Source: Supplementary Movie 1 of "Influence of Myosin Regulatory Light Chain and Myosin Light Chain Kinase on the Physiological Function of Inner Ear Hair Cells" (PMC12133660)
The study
The authors apply inhibitors of non-muscle myosin II and of myosin light chain kinase (MLCK) to the bullfrog saccule, an inner-ear organ, and test what these proteins do in the mechanics and transduction of hair cells. A hair bundle is the cluster of stereocilia protruding from the top of a hair cell.

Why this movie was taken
It is the untreated control (printed label "Before treatment") of a series continued during the MLCK inhibitor ML7 (4 µM) and after washout. The saccule was dissected, freed of its otolithic membrane and mounted, bundles facing up, between artificial perilymph below and endolymph above. It was viewed with a 60X water-immersion objective on an upright microscope. Single greyscale panel; no fluorescent marker is described. High-speed camera, 1000 frames per second, stated duration 8 s; the file holds 2400 frames. No clock or scale bar.

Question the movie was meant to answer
Does the hair bundle move when no stimulus is applied, and if so, how far, in what direction and with what time pattern?

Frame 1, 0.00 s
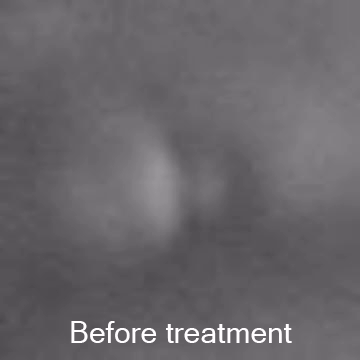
A single bullfrog saccular hair cell holds up its hair bundle here, at rest and with nothing pushing on it. The bundle is a staircase of actin-filled stereocilia rooted in the cell's stiff apical cuticular plate, with a kinocilium at the tall edge. From other work, tip links joining neighbouring stereocilia pull open transduction channels when the bundle tilts toward that edge; K⁺ and Ca²⁺ enter from the endolymph. Ca²⁺ promotes channel reclosure and slackens the adaptation motors, thought to include myosin 1c, which otherwise climb to re-tension the links. Together with gating-induced negative stiffness, this feedback can make an unloaded bundle oscillate spontaneously, spending metabolic energy. Removing the otolithic membrane frees the bundle to do so.

The experiment asks whether MLCK, which phosphorylates the regulatory light chain of myosin II, helps set that operating point; this untreated record is the baseline.

The bundle appears intact and upright, its stereocilia scattering light into a pale mound with one bright, sharply bounded, curved side. The small round body just beyond that side is probably the kinociliary bulb, which would put the excitatory direction that way. One frame gives a position only, so whether the bundle is active remains open.

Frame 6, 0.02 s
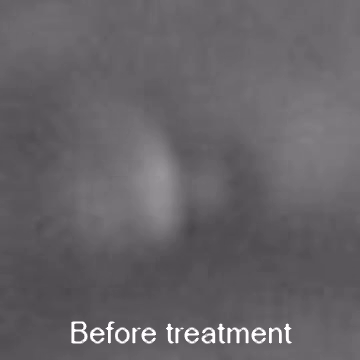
The bundle holds its position over these 20 ms. Its sharp edge and the probable kinociliary bulb keep nearly the same place and spacing, and any shift of the edge is no larger than the change in image texture across the whole field, which is probably compression.

This short stillness does not mean the bundle is passive. In other bullfrog saccular recordings, spontaneous oscillations run at roughly 5 to 50 Hz, often with slow phases between fast jumps, so 20 ms could fall within one slow phase. In that phase the adaptation motors would be gradually changing tip-link tension, moving the bundle too little to see here, until many channels open or close together and it jumps. A quiescent bundle would look the same. Because the file has only about 480 distinct images over 8 s, roughly one every 17 ms, a jump of a few milliseconds would appear only as a change of position between images.

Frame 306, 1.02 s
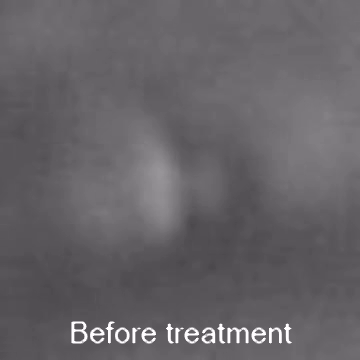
The bundle is oscillating. Three times in this second it swings toward the probable kinociliary bulb and returns: from about 0.15 to 0.23 s, 0.43 to 0.51 s and 0.80 to 0.90 s. Each time its bright edge advances by about 4% of the mound's width and the bulb is carried along, while the far side of the neighbouring structure stays put. That makes this the bundle's own movement, with nothing pushing on it.

Each swing has fast and slow parts. Most of the forward stroke is over within one or two images, and the bundle then creeps slightly further forward. It drops back just as abruptly and creeps rearward for another 100 ms or more. This is the shape of a relaxation oscillation, which other work attributes to channel gating that makes the bundle bistable and to slower myosin-based adaptation (PMC4634766). If the bulb marks the tall edge, channels probably open together on the forward stroke, Ca²⁺ entry then slackens the motors until the channels reclose, and the motors climb again at the rear. No current or Ca²⁺ is recorded.

The bundle starts and ends the second at the rear, so two end-point images alone would make it look quiescent.

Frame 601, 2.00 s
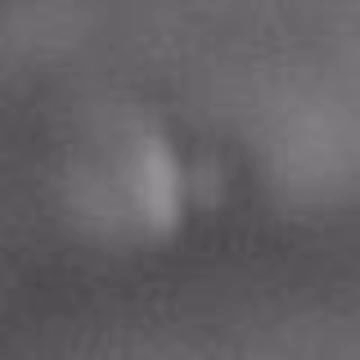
The bundle makes two more forward excursions, from about 1.30 to 1.38 s and from 1.76 to 1.86 s. The kinociliary bulb moves forward with the bright edge each time, so stereocilia and kinocilium tilt as one unit. The neighbouring structure's far side does not follow, which argues against movement of the whole preparation. The strokes are a few percent of the mound's width and cannot be given in nanometres without a scale bar.

If the bulb marks the tall edge, these are excursions in the excitatory direction, where more transduction channels should be open. Each lasts 80 to 95 ms, about as long as the three before, but the bundle waits longer at the rear between them, so onsets are now nearly 0.5 s apart instead of 0.28 and 0.37 s. A steady open phase with a variable closed phase would fit a fairly reproducible Ca²⁺-driven reclosure, and a reopening that depends on when slowly climbing motors, helped by chance channel openings, bring the bundle to its threshold. No current or Ca²⁺ is measured here.

The bundle ends near its starting place, so its operating point seems held; the caption's disappearance does not by itself signal treatment.

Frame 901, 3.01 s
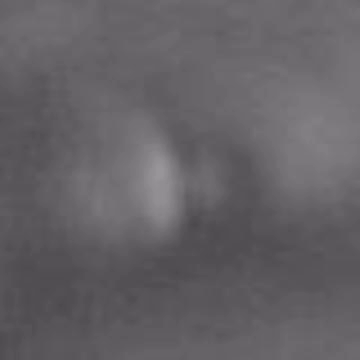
The bundle keeps oscillating, with three forward excursions this second: about 2.11 to 2.20 s, 2.57 to 2.66 s and 2.85 to 2.93 s. Between them its edge returns to the same rear level, and at 3.01 s it is at the rear again, still creeping back after the third stroke. The bulb goes forward and back with the edge each time.

The forward stays again last 80 to 95 ms, while the waits at the rear differ: about 0.36 s before the second excursion but only 0.19 s before the third. The interval between strokes is therefore set mainly by the rear phase. In other bullfrog saccular recordings the rear position is treated as the closed-channel state and oscillations as brief excursions toward the kinocilium (PMC3591416), which fits this pattern. There the adaptation motors would be rebuilding tip-link tension, and chance channel openings could trigger the next stroke early or late.

The rear level does not drift along the stroke axis, so motors and pivot stiffness still work around the same operating point, the baseline needed for ML7.

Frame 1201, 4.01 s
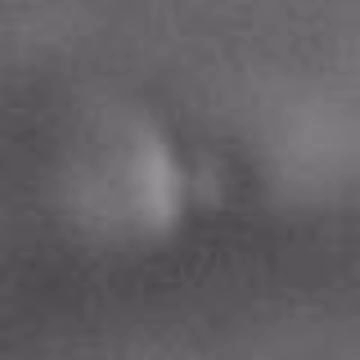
The bundle makes two forward tilts around an unchanged rear position, from about 3.27 to 3.37 s and from 3.66 to 3.77 s. Its bright edge and the kinociliary bulb go forward together by nearly the same distance, while the far side of the neighbouring structure stays put. A bulb carried along with the tallest stereocilia fits a bundle tilting as one unit.

If the bulb marks the tall edge, transduction channels open on the forward strokes and reclose on the returns. The second stay, just over 100 ms, is slightly longer than the first and creeps further forward as it lasts, as expected if Ca²⁺ entry slackens the adaptation motors and tip-link tension keeps falling until the channels close. After it the edge creeps rearward all the way to 4.01 s, as expected if the motors are climbing and tightening the links again.

The strokes come 0.4 s or so apart, as in the earlier seconds. With no net tilt over four seconds, adaptation motors and pivot stiffness still appear balanced.

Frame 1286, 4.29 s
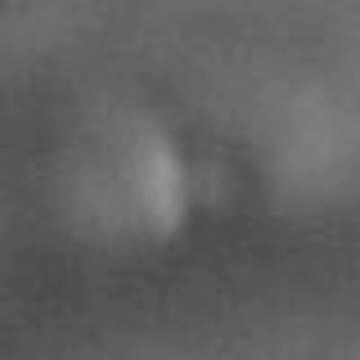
The bundle tilts forward again, after the longest rear phase so far. Its bright edge stays at the rear, within the noise, until about 4.20 s, is well forward by 4.25 s and is still there at 4.29 s. The previous stroke began at 3.66 s, so this onset comes almost 0.6 s later, against 0.28 to 0.49 s before. The kinociliary bulb moves with the edge and the gap between them does not close.

If that direction is excitatory, a plausible cause is that transduction channels open cooperatively, relaxing tension in the gating springs so the stereociliary pivots push the bundle forward. Most of the travel takes one or two images, under about 30 ms, followed by a slight further creep. Cooperative gating suits the fast part, and motors slipping as Ca²⁺ enters would suit the creep.

The whole field, neighbouring structure included, slides slowly and steadily along the line of the bright edge through the recording. That drift is at right angles to the stroke and far slower, so it does not explain the tilt.

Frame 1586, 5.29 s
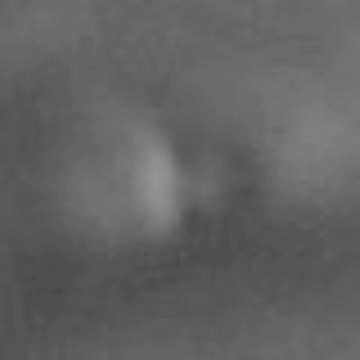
The bundle returns from its forward tilt at about 4.33 s and then makes two more excursions, from 4.81 to 4.90 s and from 5.02 to 5.12 s. Edge and bulb move together each time, as expected of stereocilia coupled to the kinocilium.

The timing is the most uneven so far. After the return the bundle waits almost 0.5 s at the rear, and its edge hardly creeps during that wait. Then it stays at the rear for only about 0.12 s before going forward again, starting from slightly ahead of its usual rear level. That suggests the second stroke was triggered before the slow rearward creep was complete. If forward is excitatory, adaptation motors would normally finish tightening the tip links before the channels reopen, but near the threshold a chance cluster of openings could set the stroke off early.

The forward stays remain steady, about 95 ms for all three. An irregular interval with a regular open phase points to noise acting mainly on the closed phase. The rear level at 5.29 s matches the earlier seconds, so the mean operating point is held.

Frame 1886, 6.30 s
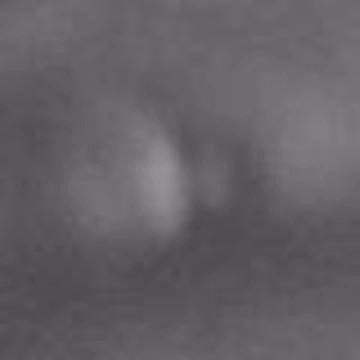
The bundle makes three forward tilts in this second, from about 5.50 to 5.60 s, from 5.81 to 5.91 s, and one that begins near 6.24 s and is still forward at 6.30 s. Each carries the bright edge and the kinociliary bulb toward the presumed tall edge with the gap between them kept. The far side of the neighbouring structure does not follow, which favours stereocilia and kinocilium tilting together over a drifting preparation.

Between tilts the bundle spends longer at the rear than forward, roughly 0.2 to 0.4 s each time, creeping rearward as it waits. This would fit adaptation motors tightening the tip links while most channels are closed, until enough channels open together, the gating springs slacken and the pivots carry the bundle forward. This is inference, since no current is recorded.

The onsets are 0.48, 0.31 and 0.43 s apart, so the bundle is running at two to three strokes per second with some irregularity. The size of the stroke varies little, as expected when channel gating rather than the waiting time sets it.

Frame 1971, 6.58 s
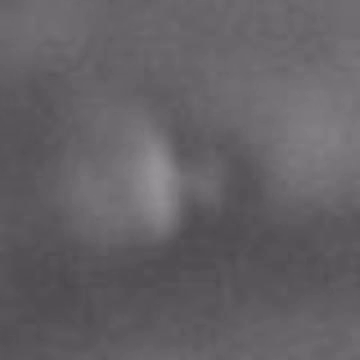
The bundle swings back from its forward tilt and spends the rest of this interval at the rear. The return has two parts: a drop covering well over half of the distance by about 6.33 s, within one or two images, then a slower rearward creep, with noise on it, to about 6.55 s. The kinociliary bulb goes back with the edge, and the dark space between the bulb and the neighbouring structure widens, so the movement is the bundle's own.

If rearward is inhibitory, the fast drop would be channels closing together as Ca²⁺ promotes reclosure, which tightens the gating springs and pulls the bundle back. The creep that follows would be adaptation motors climbing and restoring tip-link tension. Earlier returns have the same fast-then-slow shape, and it separates the two contributions better than any single position does.

The bundle again ends near its usual rear position, where it is probably approaching the threshold for the next stroke.

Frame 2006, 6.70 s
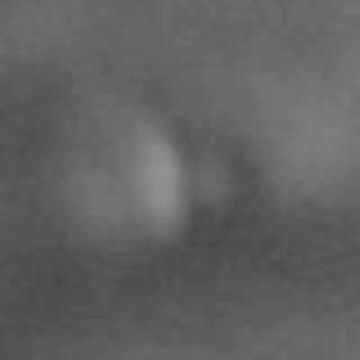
The bundle makes another forward tilt, seen here closely in time. It stays at the rear until about 6.64 s. Its bright edge is past the midpoint by 6.66 s, further forward at 6.68 s, and remains forward at 6.70 s. The kinociliary bulb goes with it without a measurable lag, as across the recording so far, so the stereocilia and kinocilium behave as one unit at this time resolution. The far side of the neighbouring structure does not move.

A long rear phase followed by a step within about 30 ms fits a relaxation oscillation. Adaptation motors probably tighten the tip links while most channels are closed, until channels open cooperatively and the pivots carry the bundle forward. That speed favours gating over motor slip for the main stroke, although the edge then gains a little more ground, as slipping motors would produce.

The previous stroke began near 6.24 s, so this one follows after about 0.43 s, close to the usual spacing.

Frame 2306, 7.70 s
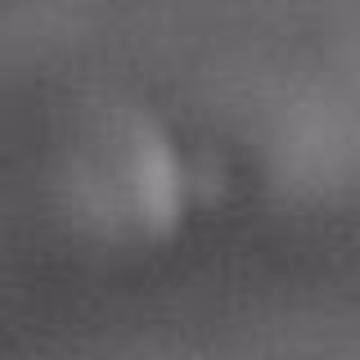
The bundle returns from its forward tilt at about 6.77 s and then makes two further excursions, from 7.04 to 7.12 s and from 7.40 to 7.48 s. Edge and bulb go forward and back together by about the same distance as before, and the far side of the neighbouring structure does not follow. At 7.20 and 7.53 s the bundle is already back at or near the rear, settling after each stroke, and at 7.70 s it is rearward of its position at 6.70 s.

If rearward is inhibitory, most transduction channels are probably closed during these waits of about 0.3 s, with adaptation motors rebuilding tip-link tension. The forward stay that ends at 6.77 s is just over 100 ms and the next two are about 80 ms, so the open phase varies little.

The strokes are now about 0.36 s apart, slightly closer than average but well within the spread already seen. The bundle has a clear preferred rear position with shorter forward visits, and the untreated operating point appears held.

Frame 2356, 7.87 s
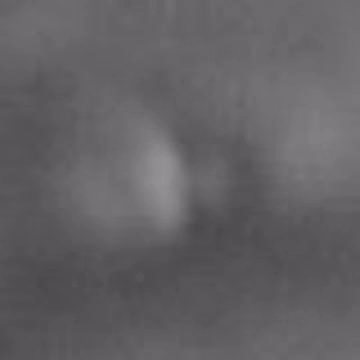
The bundle makes another forward tilt. It holds the rear position through 7.78 s, its bright edge lies well forward at 7.81 s, and it creeps slightly further forward until 7.87 s. The kinociliary bulb is carried forward with it, while the far side of the neighbouring structure does not follow.

This repeats the stroke at 6.66 to 6.70 s: a long wait, then a shift within one or two images, here under 30 ms. The wait since the last return is about 0.3 s, which probably lets adaptation motors tighten the tip links until channels open together and the pivots push the bundle forward. The slow forward creep while it stays there would fit motors slipping as Ca²⁺ enters, before the channels reclose.

The edge is also displaced along its own length compared with the start of the movie. The neighbouring structure is displaced equally, so that part is slow drift of the whole preparation, at right angles to the bundle's stroke.

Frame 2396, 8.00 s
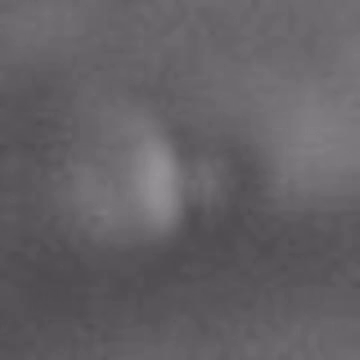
The bundle completes its last forward excursion by tilting back. Its bright edge is still forward at 7.87 s, has dropped most of the way toward the presumed short edge by about 7.90 s, and creeps further rearward to 8.00 s. The kinociliary bulb returns with it.

The forward stay lasted about 95 ms. If forward is excitatory, Ca²⁺ entry during that stay probably slackens the adaptation motors until channels reclose together and the bundle swings back. A fast drop followed by a slow creep suits reclosure and then motor climbing, though neither is measured.

Over 8 s the untreated bundle made twenty such excursions without a stimulus, about 2.5 per second, along the axis through the kinociliary bulb. The forward stays were all 80 to 110 ms long, while the waits at the rear ranged from about 0.12 to 0.48 s, so the rhythm is sustained but not strictly periodic. Stroke size, about 4% of the mound's width, did not decline. The nanometre amplitude remains undetermined, and nothing here tests MLCK itself.

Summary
The hair cell carries a staircase of stereocilia coupled to a kinocilium. From other work, tip links gate its transduction channels, Ca²⁺ promotes their reclosure and myosin adaptation motors restore link tension, a feedback that can drive an unstimulated bundle to oscillate. This untreated bundle oscillated throughout the 8 s. It made twenty excursions toward the probable kinociliary bulb, the first at 0.15 s and the last at 7.80 to 7.90 s, about 2.5 per second. Each was a fast forward stroke, a stay of 80 to 110 ms with a slight further creep forward, a fast drop back, and a slower creep rearward during a wait of about 0.12 to 0.48 s. This fits a relaxation oscillation in which channels gate together on the fast strokes and adaptation motors slip or climb on the slow ones, although no current or Ca²⁺ was recorded. Stroke size and rear position hardly changed, so the operating point showed no lasting shift. Nothing in this movie tests MLCK.

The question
Yes, the bundle moves with no stimulus applied. The direction is toward the bulb and back, excitatory first if the bulb marks the tall edge; edge and bulb move together while the far side of the neighbouring structure stays put. The distance is about 4% of the mound's width; without a scale bar it cannot be given in nanometres. The time pattern is a sustained, two-position oscillation with onsets on average 0.40 s apart (range 0.21 to 0.57 s), spending roughly a quarter of the time forward. It is slower than the 10 to 80 Hz described in another bullfrog saccular study (PMC3313926). A slow drift of the whole field runs at right angles to the stroke and does not account for it. Because each fast stroke takes only one or two images, its true speed is not resolved.

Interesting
First, the forward stays are nearly constant in length while the rear waits vary about fourfold. This could mean that Ca²⁺-driven reclosure is reproducible, but reopening depends on motors bringing the channels near a threshold where chance openings decide the moment. Confidence in the pattern is high, in the cause moderate to low. Varying endolymphatic Ca²⁺ or applying a steady offset force, and measuring the two durations separately, would test it.

Second, the stereociliary edge and probable kinociliary bulb move together by nearly the same distance with no measurable lag at this sampling, suggesting tight coupling during spontaneous strokes. Confidence is fairly high for shared timing, moderate for equal amplitude because the bulb is faint. Tracking both at the original 1000 frames per second, before and after dissecting the kinocilium free, would test it.

Third, the companion movies suggest that the balance between the two positions is what changes. A bundle that looks like the same one, 60 min after ML7, stays mostly forward and makes only three brief rearward dips in 8 s; after washout it again cycles a few times per second, with time shared more evenly between the positions. This could mean that MLCK activity helps set the resting tension that closes channels. Confidence is low, because this is one bundle and ML7 may have other targets. More bundles, a second MLCK inhibitor and simultaneous recording of transduction current would test it.

